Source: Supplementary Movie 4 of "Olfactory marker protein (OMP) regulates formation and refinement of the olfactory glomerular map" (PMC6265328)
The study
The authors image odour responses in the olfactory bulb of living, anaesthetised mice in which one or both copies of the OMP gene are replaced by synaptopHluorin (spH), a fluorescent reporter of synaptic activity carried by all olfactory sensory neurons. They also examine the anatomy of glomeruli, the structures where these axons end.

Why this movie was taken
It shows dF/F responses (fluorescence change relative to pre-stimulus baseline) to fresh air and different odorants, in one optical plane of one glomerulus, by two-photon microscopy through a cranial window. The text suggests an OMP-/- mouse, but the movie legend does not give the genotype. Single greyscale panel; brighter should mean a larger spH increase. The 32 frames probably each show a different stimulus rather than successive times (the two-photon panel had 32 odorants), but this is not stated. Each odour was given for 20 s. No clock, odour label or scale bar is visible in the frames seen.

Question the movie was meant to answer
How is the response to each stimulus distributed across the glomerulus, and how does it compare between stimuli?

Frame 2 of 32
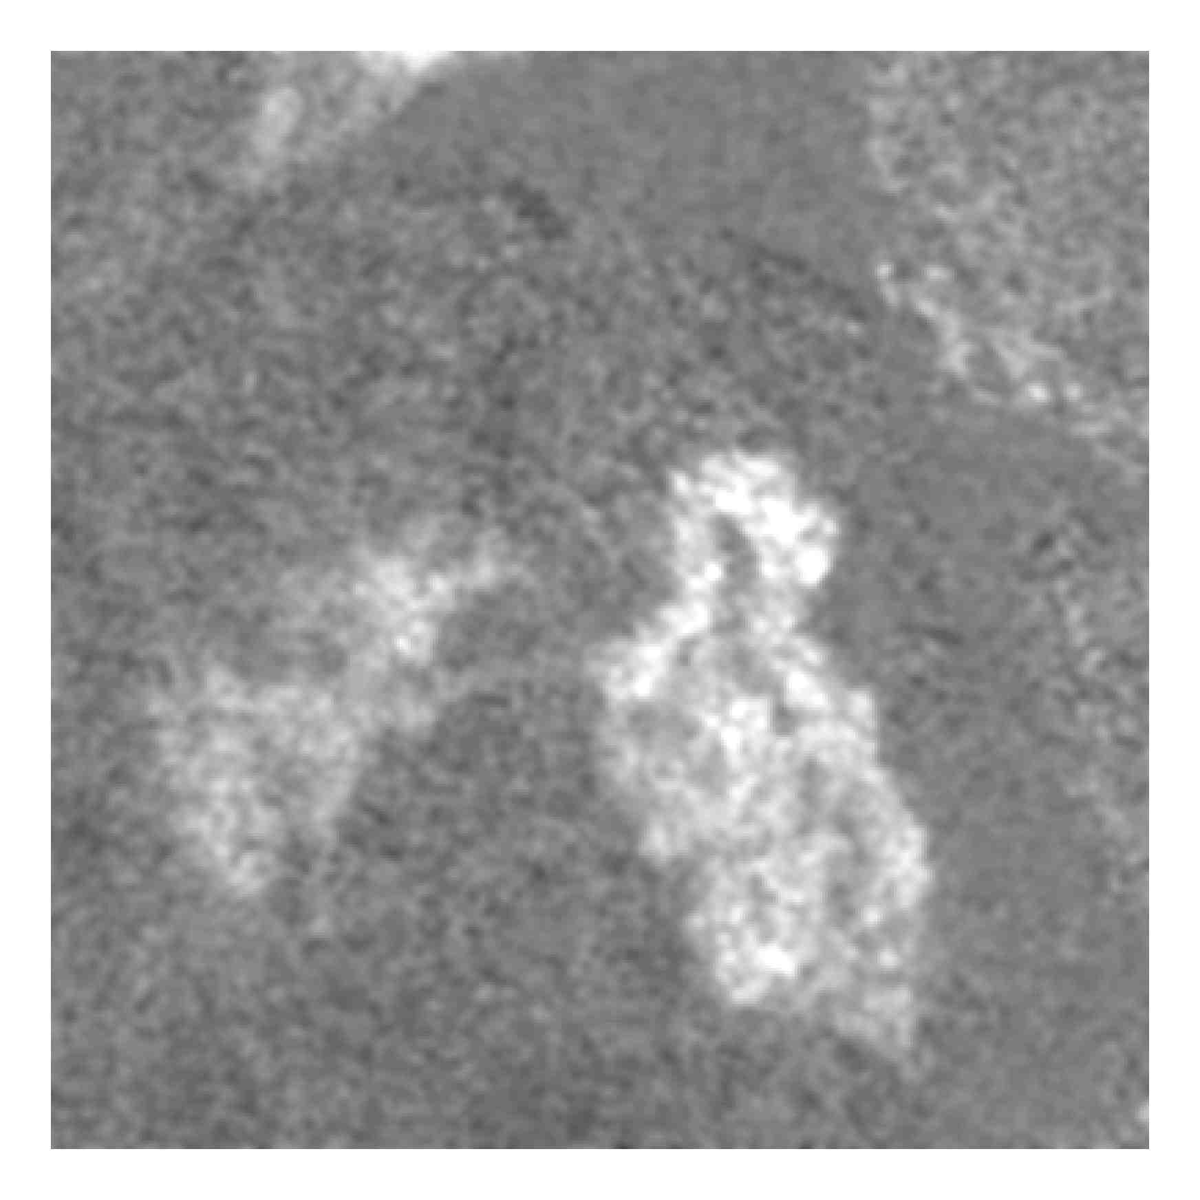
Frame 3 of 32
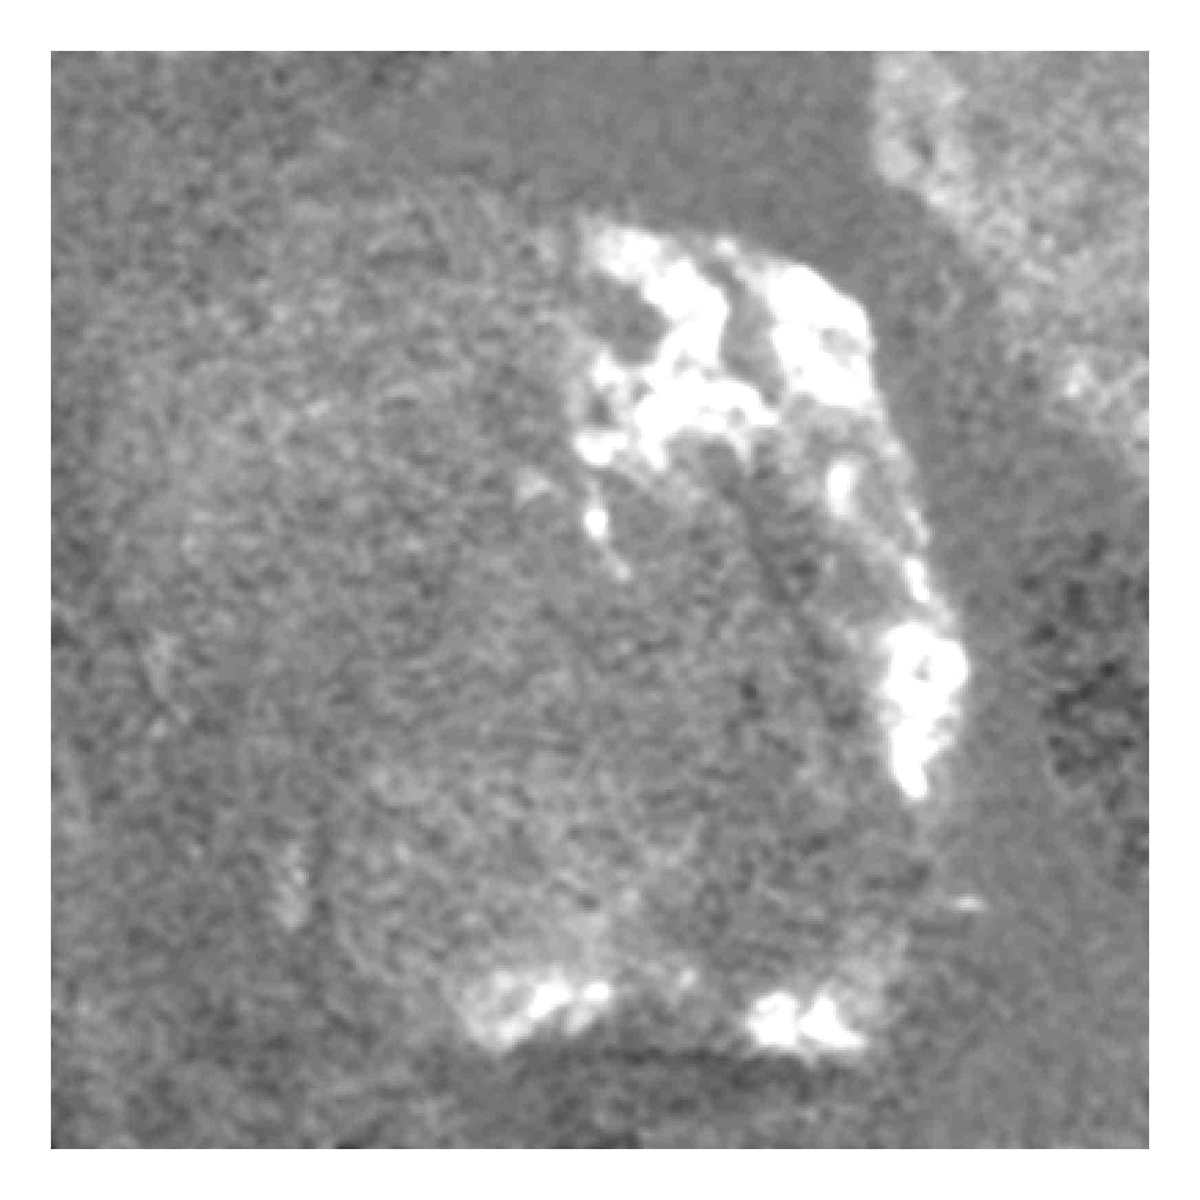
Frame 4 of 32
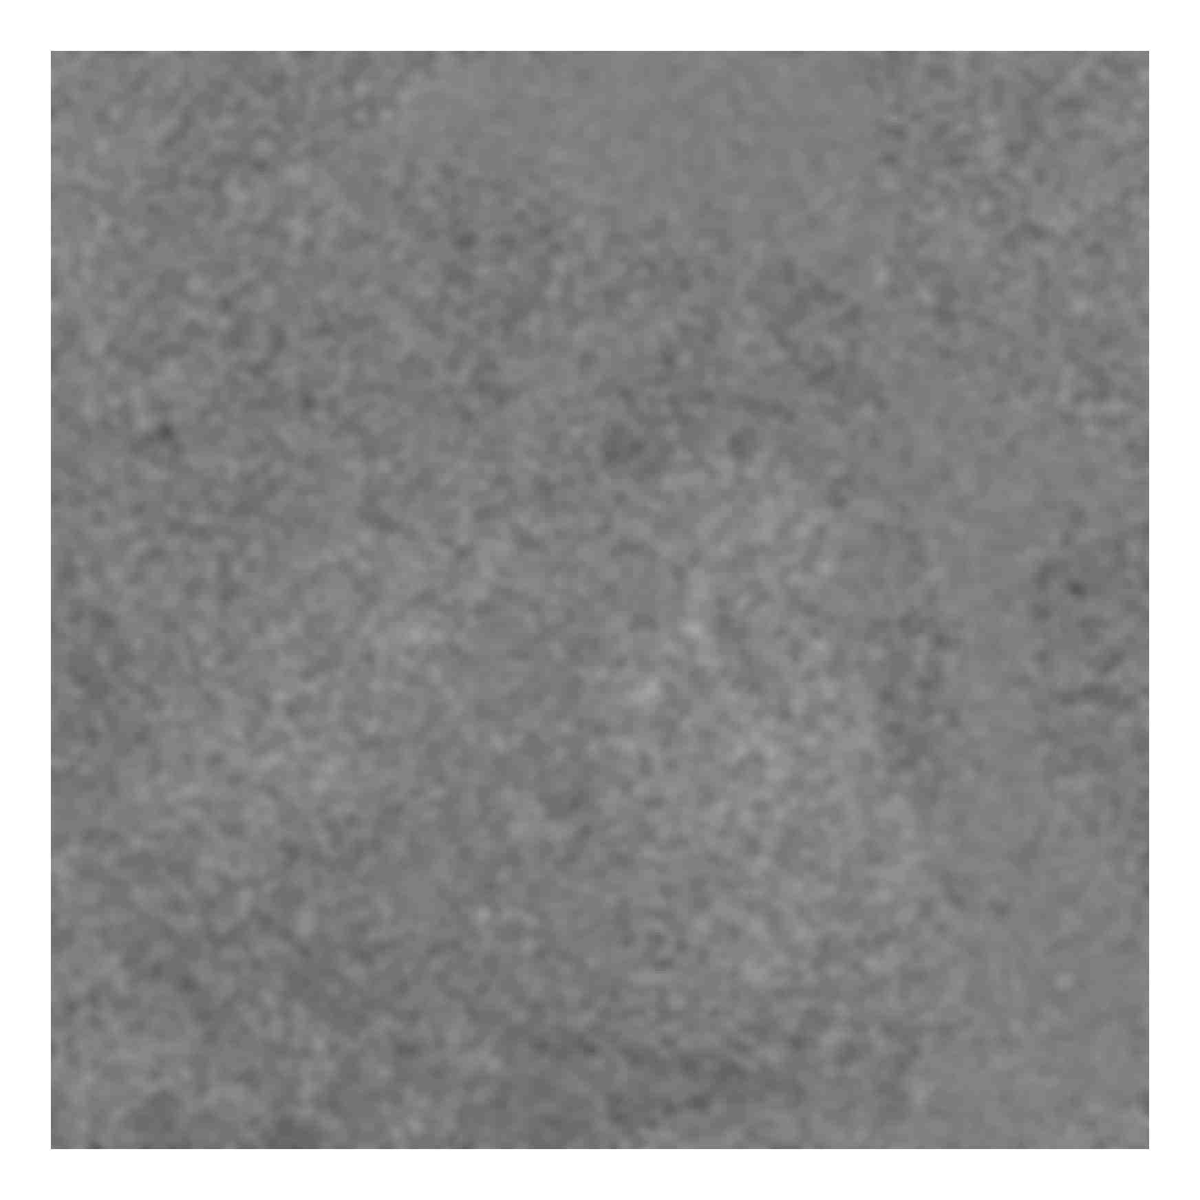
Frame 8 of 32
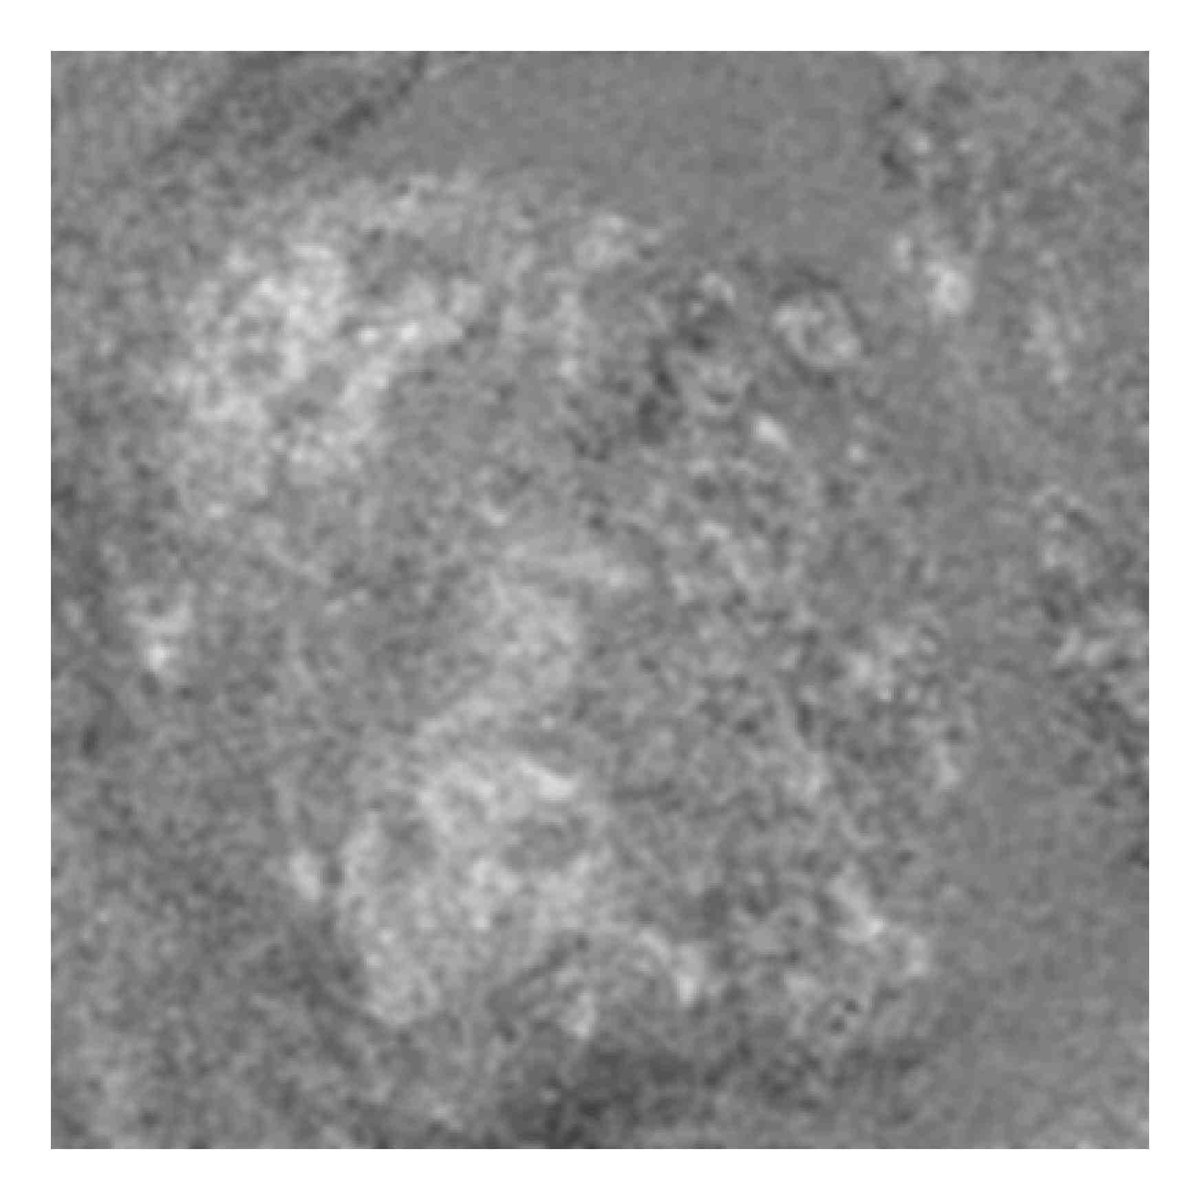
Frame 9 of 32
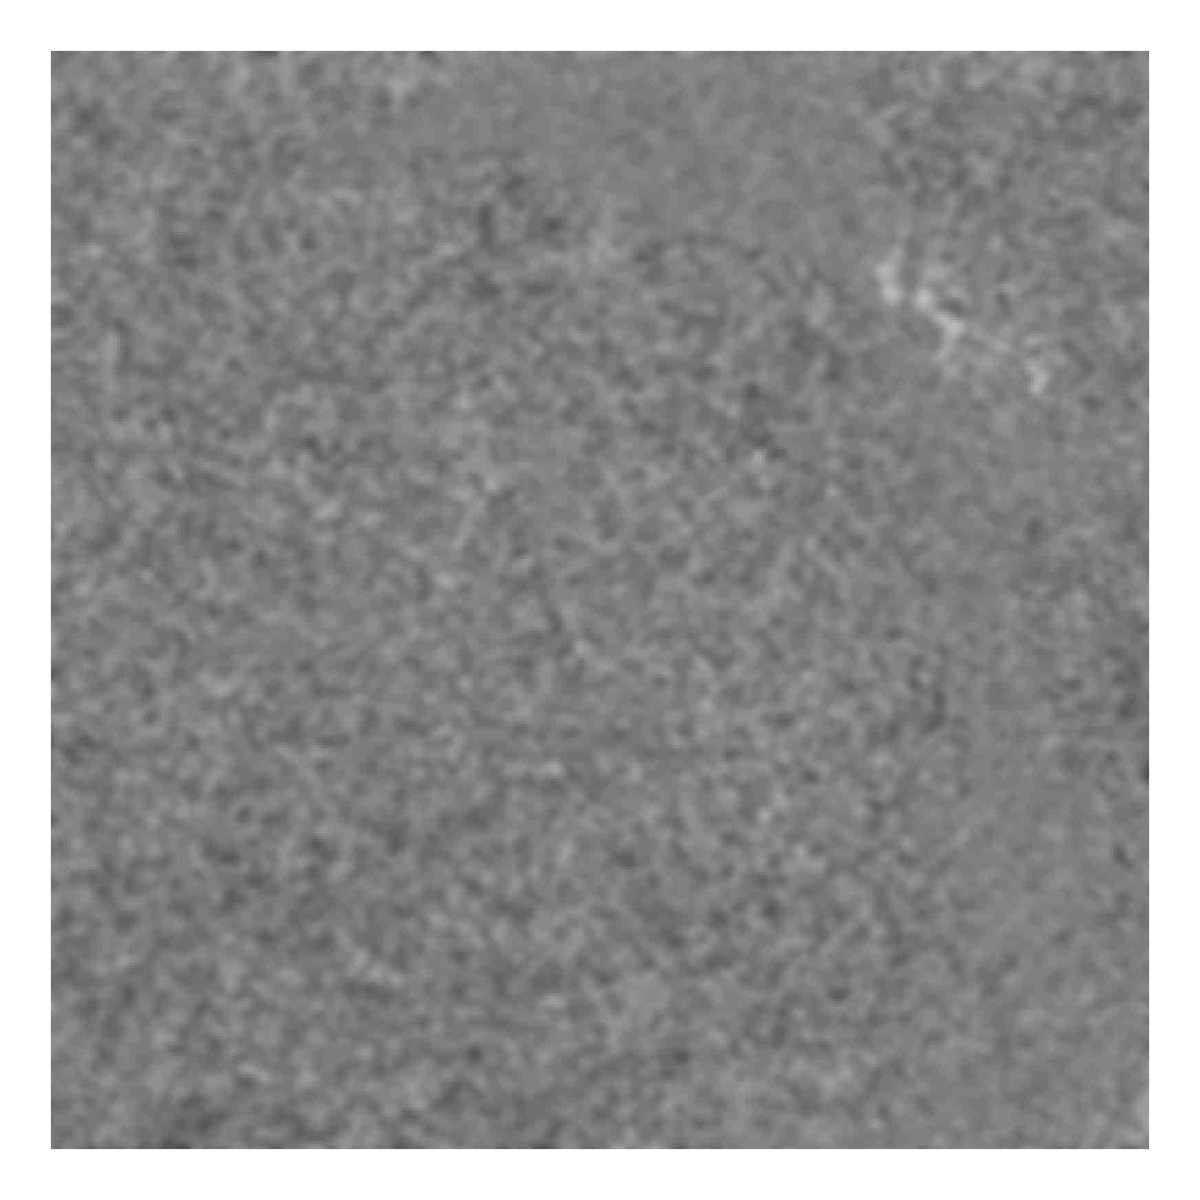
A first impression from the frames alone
Neighbouring neuropil on both sides responds with the flank population in two repeatable combinations. Seen: neuropil beyond the shoulder brightens in frames 2, 5, 10, 16, 20 and 25, the clear flank-partner responses, and not in the pure shoulder-core frames 11 and 14. Its layout takes two forms. In 2 and 16 a band along the upper edge lights and the opposite neighbour shows broader or weaker signal. In 5, 10 and 20 the far corner lights together with the compact edge patch of the opposite neighbour. The edge patch also responds without the flank (9, 18). Inference: the flank axons may share receptor tuning with axons in adjacent glomeruli, as if one of these were their usual target and the flank axons had strayed. Alternatively, the stimuli fall into two chemical classes, and the flank receptor answers both while the neighbours' compartments tell them apart. The notes mention neighbours one frame at a time but not this grouping.

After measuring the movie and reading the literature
Tissue around a mixed glomerulus splits its odours
In one mouse smell-relay unit, seven odours that activate one inner patch also activate tissue just outside it, in two repeatable layouts (five odours and two odours), while other odours activate the patch without them; overlapping odour tastes of separate inputs is the simplest explanation, but this was not tested.

Not testable here, and needed for any claim about cause: repeat trials, receptor labels, a wider field, and the same analysis in OMP+/- mice. What follows concerns one glomerulus, one plane and 32 stimuli.

The movie shows odour responses of a glomerulus with three input territories; the "flank" is one. The first reader noticed tissue outside it lighting with the flank in two layouts. That is real. A far corner responds to 5 of 32 stimuli (5, 10, 17, 20, 25), a band at the upper edge to 2 (2, 16), and they share none. All 7 also drive the right flank. A template from one frame finds the same structure in the others. The flank keeps its shape and place between layouts, so depth or drift is not the cause.

The rule is narrower than first stated. Of 13 right-flank frames, 6 show neither corner nor band. The band is not correlated with the flank beyond chance. The opposite edge patch responds in 8 frames, one doubtful because its map does not match; of the other 7 the corner joins in 3. The lower-right fragment passes threshold in 1 of 2 band frames. Clustering by tuning joins corner with patch and band with lower-right fragments, but the correlations (0.79, 0.66) drop to 0.36 and 0.16 without the few stimuli that drive them.

Fig 2g plots the territories of this glomerulus. Its flank spectrum matches the movie at r=0.98 and falls to about -0.2 when shifted by one, so frame number is odour number. It plots no spectrum for the neighbours, though its flank correlogram lights the corner.

Stray flank axons are a poor explanation for these structures: stimuli 2 and 16 drive the flank and leave the corner at 0 and -6, and 5, 10, 20 and 25 leave the band dark. In Movie 3 a simple match between a corner structure and an interior spot reaches 0.93; corner and flank reach about 0.6. My inference, about 70%, is that corner and band are separate inputs with tuning that partly overlaps the flank's. Similar spectra appear elsewhere in the paper (band 0.91, corner 0.84), but the corner's counterpart also matches the flank at 0.70, so that support is modest. The corner could be fibre light.

Overlapping tuning among neighbouring glomeruli is known, and local sharing in OMP-null bulbs is the source paper's own theme. What remains is an undescribed, mostly ordinary detail. Six source and supplementary figures on other fields were not viewed; the call budget is spent.

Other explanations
1. Flank axons strayed from one of these neighbours. For: the paper reports local duplicates; corner-flank r about 0.6. Against: the corner is silent in 2 of the 7 clearest flank frames (2, 16), the band in 5 of 7. About 7% for these structures; a parent outside the field cannot be excluded.

2. Corner plus patch are one receptor, and band plus lower-right another, each on both sides. For: clustering, r=0.79 and 0.66. Against: excluding frame 25, the patch responds in 7 frames and the corner thresholds in only 3 of them (5, 10, 20; weak corner template also in 8 and 18); the lower-right fragment reaches threshold in 1 of the 2 band frames; correlations fall to 0.36 and 0.16 without the driving stimuli. About 20%. Needs labelled axons; not run.

3. Ordinary local similarity of neighbours' tuning or chance overlap, independent of OMP loss. For: known from papers opened below; compatible with the preferred account. Against: nothing measured here. About 60% that nothing more is needed.

4. Motion, depth or display effects. Possible for frame 25. Against elsewhere: recurring templates and constant flank maps. About 5%.

5. Corner light from fibre bundles or out of focus. For: the approximate overlay (score 0.51) puts it beside fibre tracts. About 25%, for the corner's anatomical identity only; would leave its tuning.

Items 2, 3 and 5 can coexist, so the percentages do not add to 100.

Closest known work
Nearest: PMC6265328 (source; opened). Same: microdomains, neighbouring fragments sharing tuning, and the flank spectrum of this glomerulus. Left as new: only the tuning of the tissue around the Fig 2g glomerulus, in two layouts that do not match a single microdomain.

PMC6952415 (passages opened). Same: glomeruli around MOR18-2 have partly overlapping response spectra (tunotopy); it cites Soucy et al. that neighbours tend to respond to overlapping ligands. Differs: intrinsic imaging of whole glomeruli, no OMP comparison, no sub-glomerular patches.

PMC9352350 (passages opened). Same: distinct neighbouring glomeruli activated by structurally similar odorants. Differs: whole glomeruli, no OMP loss.

PMC3632605 (keyword search without matches; opening of abstract seen): OMP-null spH imaging; not read in full.

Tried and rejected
- Depth or drift as the cause of the two layouts: rejected.
- Neighbours respond with every clear flank response: rejected, 6 of 13 right-flank frames (3 of 9 with both parts) have neither corner nor band.
- Band correlated with the flank: not beyond chance over 32 stimuli (r 0.19-0.26).
- Stray flank axons for these structures: disfavoured by strong flank frames without corner or band.
- Corner and patch as one input: not established.
- Two clean chemical classes: not supported if table numbering holds.
- Shift routine failed; replaced by brute-force correlation in a check.
- Registration to Movie 2 is weak (0.51), so glomerular identities are not pressed.

